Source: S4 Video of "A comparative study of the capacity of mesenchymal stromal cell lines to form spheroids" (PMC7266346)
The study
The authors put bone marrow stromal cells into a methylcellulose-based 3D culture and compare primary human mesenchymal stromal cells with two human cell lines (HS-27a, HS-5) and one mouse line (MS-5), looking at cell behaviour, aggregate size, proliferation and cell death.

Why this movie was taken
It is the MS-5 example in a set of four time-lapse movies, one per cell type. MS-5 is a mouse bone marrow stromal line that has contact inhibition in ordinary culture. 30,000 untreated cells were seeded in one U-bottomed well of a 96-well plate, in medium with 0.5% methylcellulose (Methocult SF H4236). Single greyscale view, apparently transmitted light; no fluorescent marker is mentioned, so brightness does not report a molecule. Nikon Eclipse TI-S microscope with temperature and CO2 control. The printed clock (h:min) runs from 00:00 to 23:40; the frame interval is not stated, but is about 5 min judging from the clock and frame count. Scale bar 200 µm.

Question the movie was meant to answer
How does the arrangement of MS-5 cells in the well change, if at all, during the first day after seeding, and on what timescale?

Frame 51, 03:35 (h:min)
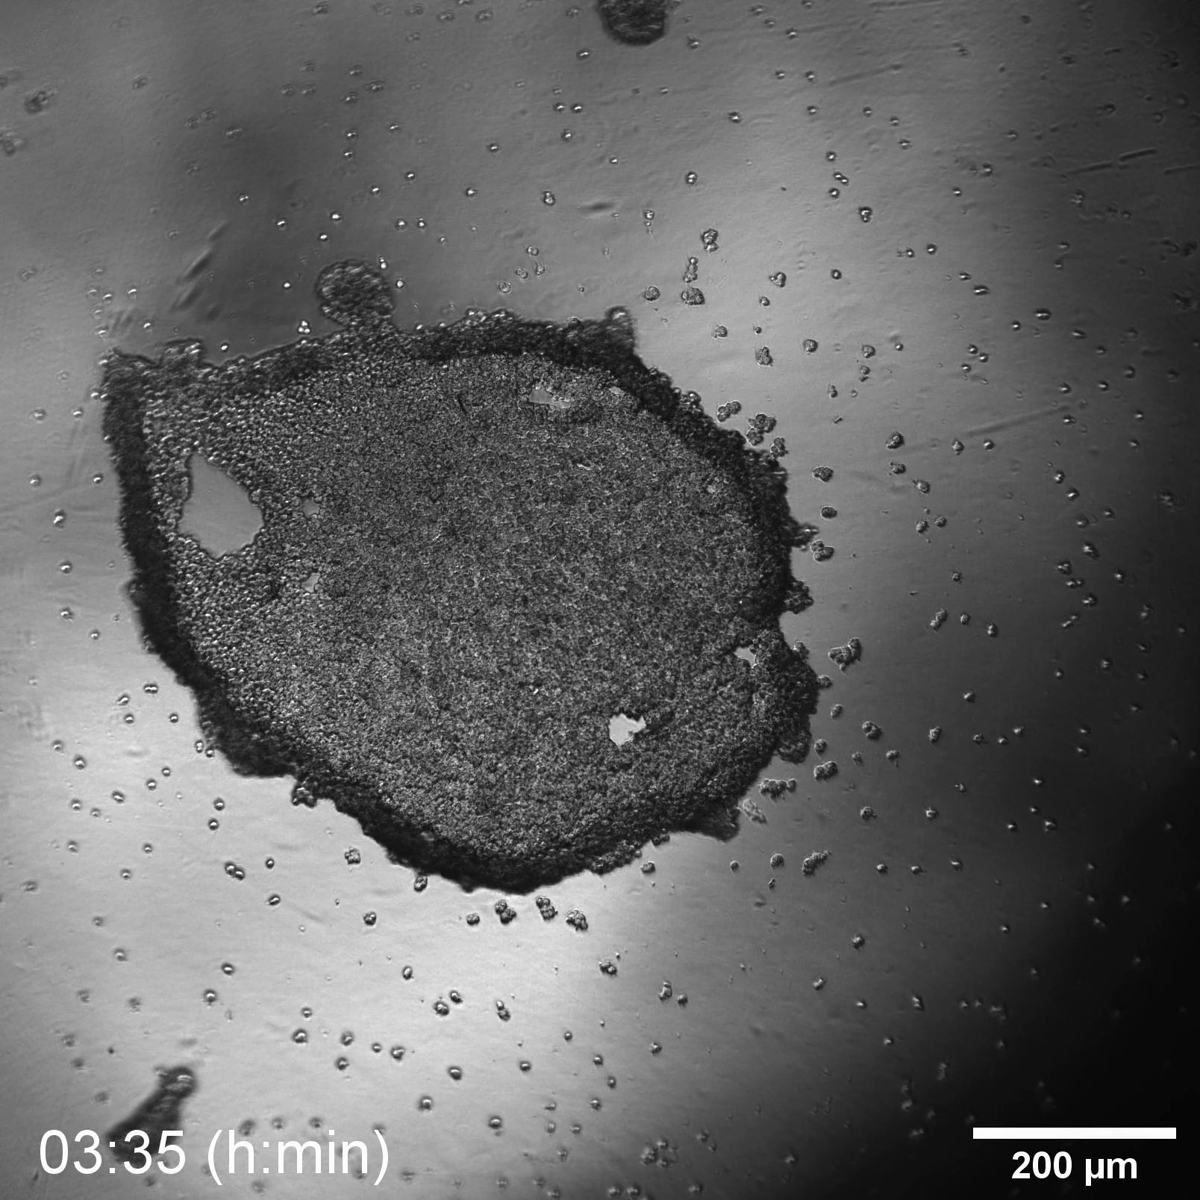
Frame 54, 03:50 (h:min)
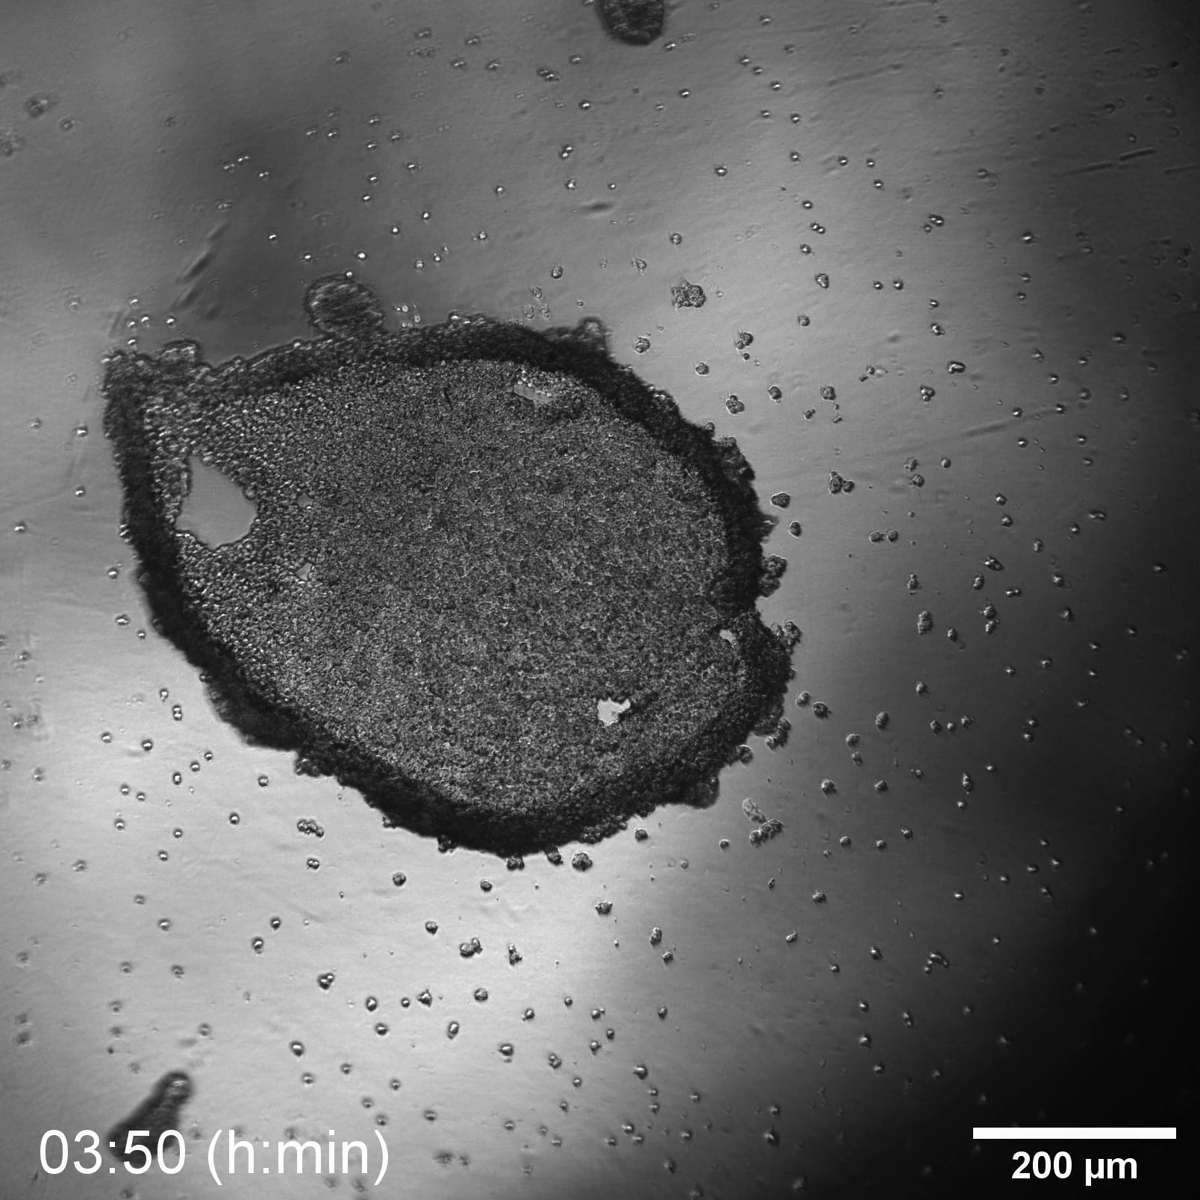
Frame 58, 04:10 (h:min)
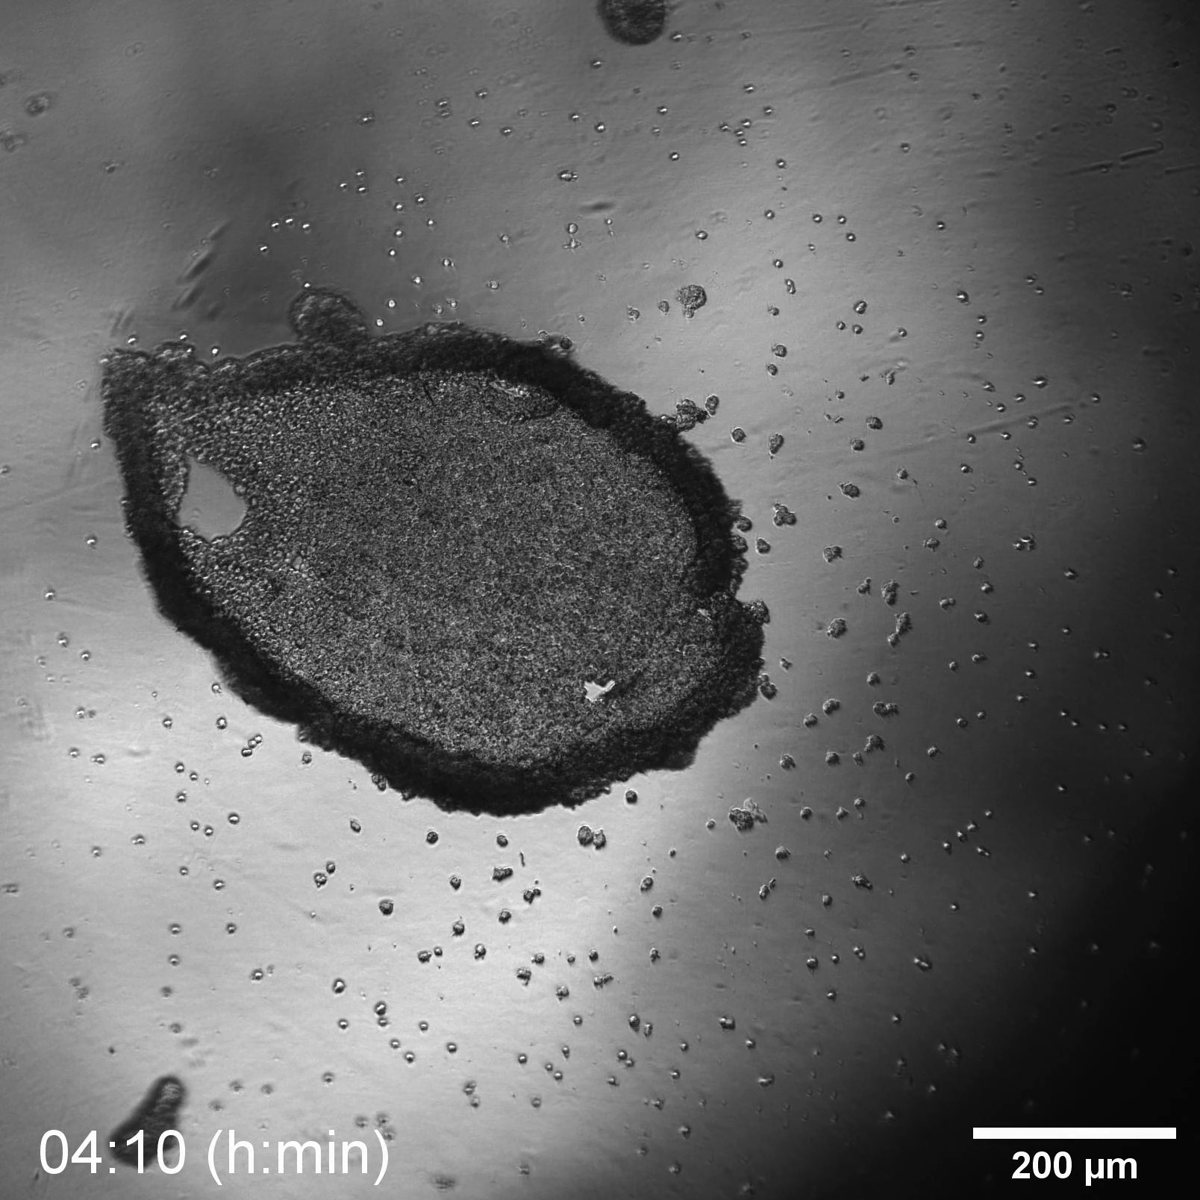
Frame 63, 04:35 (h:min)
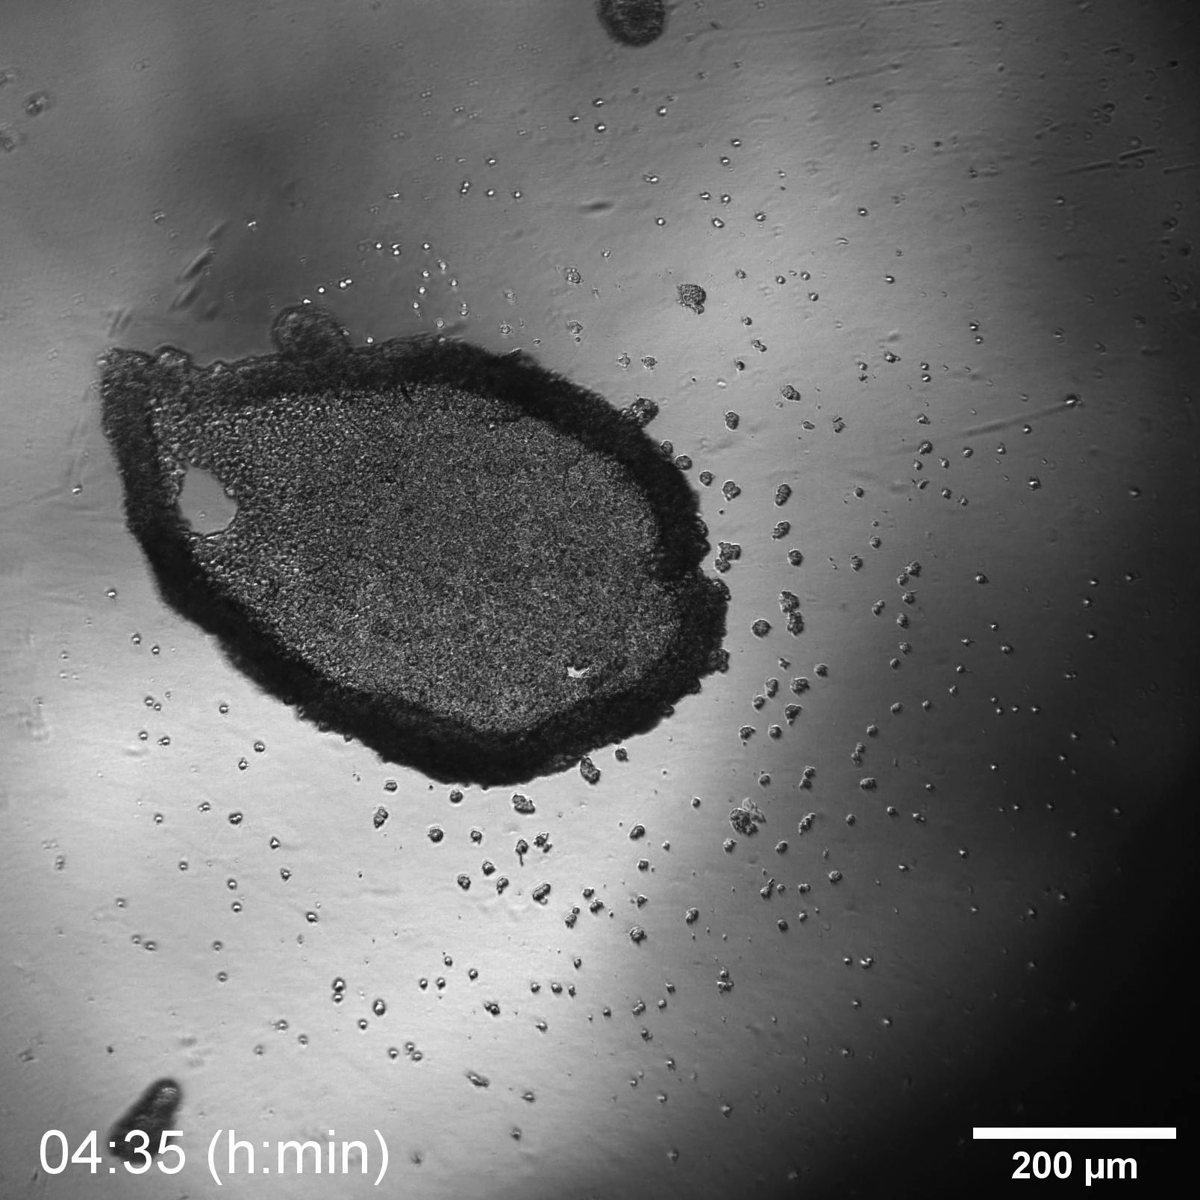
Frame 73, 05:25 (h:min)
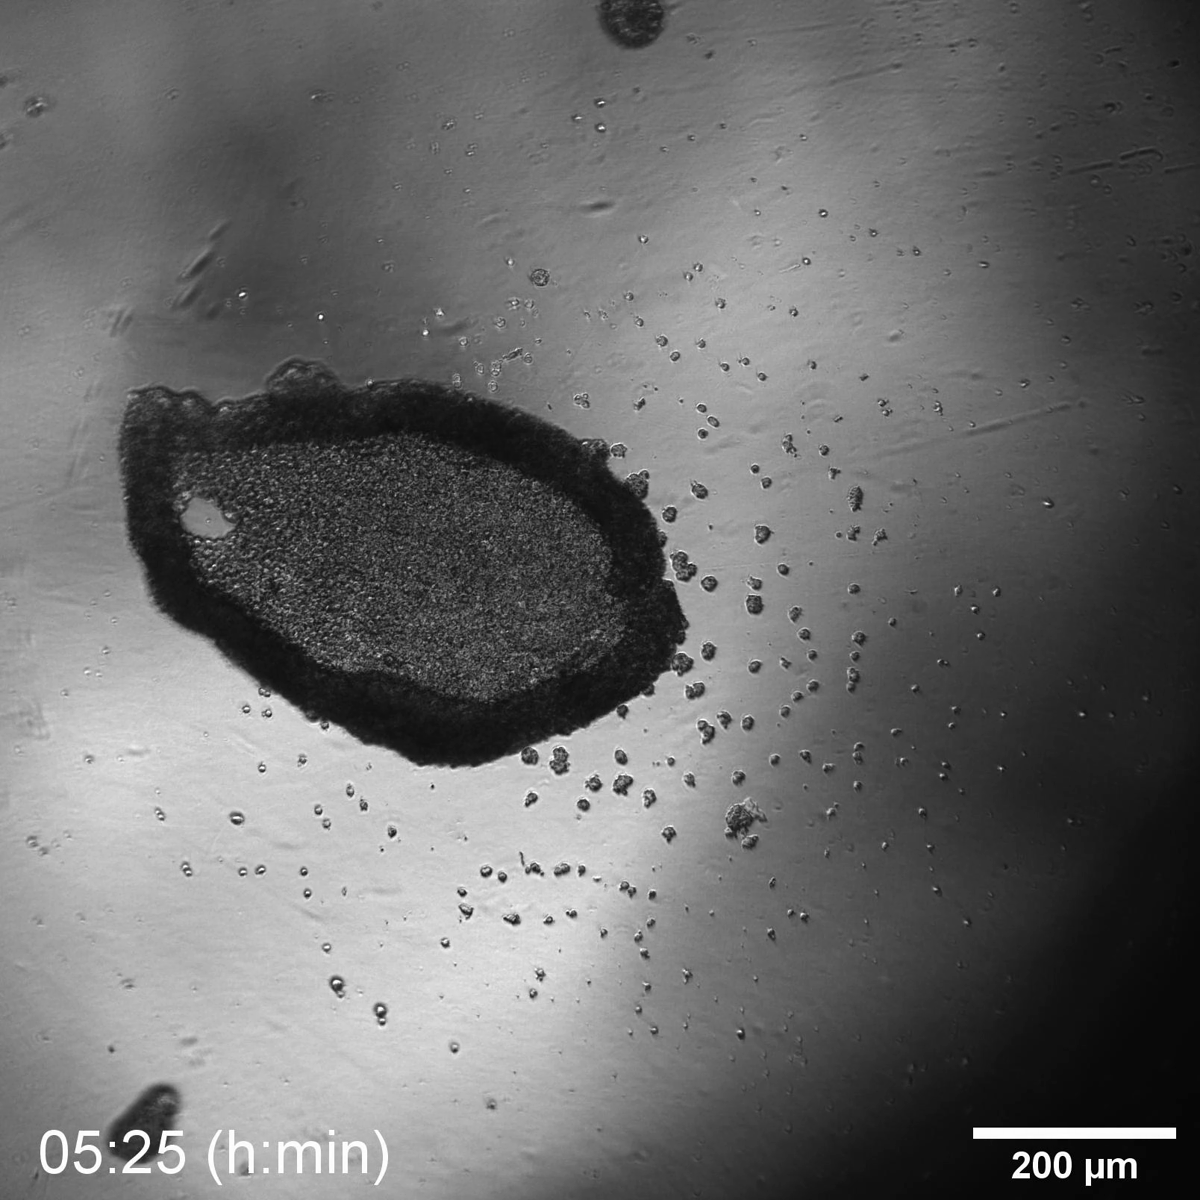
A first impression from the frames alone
The main body stays fixed at its left end while its right tip contracts away from the low point. Seen: the upper-left corner holds until about 04:50 and then yields only partly. After that the left end hardly moves until 23:40, while the right tip draws back from the place where free clumps collect. Nearby free clumps slide at several µm/min, so a large free body would be expected to drift. Known: methylcellulose gives integrins no specific ligand. Inference: MS-5 cells may have stuck to the well wall or to matrix they laid down, turning symmetric contraction into a directed pull. The summary says that the companion primary, HS-27a and HS-5 main bodies end nearer the low point. A scratch, plate defect or tilt in this well could also explain the fixed end.

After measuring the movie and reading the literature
Shrinking cell sheet stayed held at one end
In the one mouse-cell well filmed, a shrinking cell sheet was held at its left end, probably by the well wall; one corner came loose within about 15 minutes and sprang back, and the cell mass ended about 0.3 mm from where loose clumps gathered.

What is untested comes first. There is one MS-5 well, no non-adhesive control, no blocking of adhesion and no stain, so neither the substance holding the sheet nor any link to MS-5 cells can be decided.

The observation itself is sound. From frame 77 to 292 the left edge stays within about 10 µm while the right edge retracts about 206 µm and the centroid shifts about 105 µm left. Plate marks do not follow. Loose clumps converge near (600,615) px in three of three time windows, yet the body ends about 317 µm away. In the three companion movies the bodies end about 2, 61 and 64 µm from the matching point, so none of three repeats the offset.

Tracking texture inside the sheet shows contraction whose motionless point lies near the left end in three of three windows from frame 28 to 65, before the body is compact. HS-27a also flows off-centre early and still ends near its low point, so this alone is not decisive.

The strongest clue is one event. The upper-left corner barely moved for over an hour while the interior flowed away from it. Between frames 66 and 69 it jumped about 22 µm right and 24 µm down, and the interior briefly reversed. The plate did not shift and clump flow did not jump. I infer release of a tensed attachment.

A test added for this version cuts against part of that. Sudden body jumps of equal or larger size also occur in the primary and HS-27a movies, so a jump alone is not evidence of an anchor. The MS-5 event differs in being largest at the corner and fading across the sheet, while the primary jump is nearly rigid; HS-27a is less clear. The mid-left edge held sideways during the release but moved several µm downward, and it crept slightly left at frame 79. One of two satellites also lodged away from the low point for 7 h.

I therefore put pinning at 0.85. A scratch beside the corner remains possible at about 0.25.

The paper reports disk contraction and cites this movie, but no anchor, release or offset; its day-1 example is nearly round. Fibroblast sheets that stall at pinned points while peeling and shrinking are already described. What remains is the same behaviour in one U-bottom methylcellulose well, useful mainly as a caution about treating this movie as typical.

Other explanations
(a) Snag on a scratch or plate defect, about 0.25. For: scratch-like marks lie beside the upper-left corner; 1 well only. Against: the mid-left edge holds too, without an obvious mark, but marks under the body are hidden.
(b) Friction, gel drag or stick-slip with no attachment, about 0.12. For: jumps occur in centred companion bodies. Against: the centroid moves about 105 px away from the low point, and the MS-5 release is corner-weighted while the primary jump is near-rigid.
(c) Stage drift or jolt, under 0.02: plate shift zero in frames 66-69.
(d) Tilted well, under 0.05: free clumps in the same well converge near (600,615), not at the body.
(e) Uneven edge thickening alone, under 0.05: the rim thickens all round and does not explain the release.

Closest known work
Nearest: PMC13274700 (opened at passages). Contractile NIH-3T3 sheets peel from PDMS and shrink; points where cells are pinned to the surface stall the peeling, which continues past them. Same: contracting fibroblast-like sheet stalled at pinned points. Differs: days-old sheet on adhesive PDMS, cut free by hand.
PMC8514103 (opened at passages): RAS-induced 2D-to-3D retraction, likened to active dewetting, with falling matrix adhesion and rising tension. Differs: confined epithelium, no one-sided anchor.
PMC9089918 (opened at passages): treats ordinary U/V-bottom wells with anti-adherence solution because stem cells attach. Differs: no release dynamics in the passages read.
PMC7001941 (opened at passages): glioma aggregates on adhesive and non-adhesive gels.
Left as new: only the setting, freshly seeded MS-5 cells in methylcellulose in a U-bottom well, pinned at one end and displaced, n=1.

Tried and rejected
Dropped: the claim that only an anchor release could produce a sudden reversal; companion movies show jumps as large or larger. Dropped: the claim that the mid-left edge was fully still. Stage jolt excluded. Measurement limits: 'scratch UL' in a check overlaps the sheet; the 'plate' column in a check is contaminated by streaming clumps; TRlines in a check match poorly; single-frame fixed points scatter, so averages were used; checks returned nothing and were rerun; segmentation before frame 77 in a check, and HS-27a before about frame 161 in a check, are unreliable; automatic clump speeds are capped by the search radius; the HS-27a plate control rests on only 8-15 patches at frames 50 and 61, and HS-5 had none.

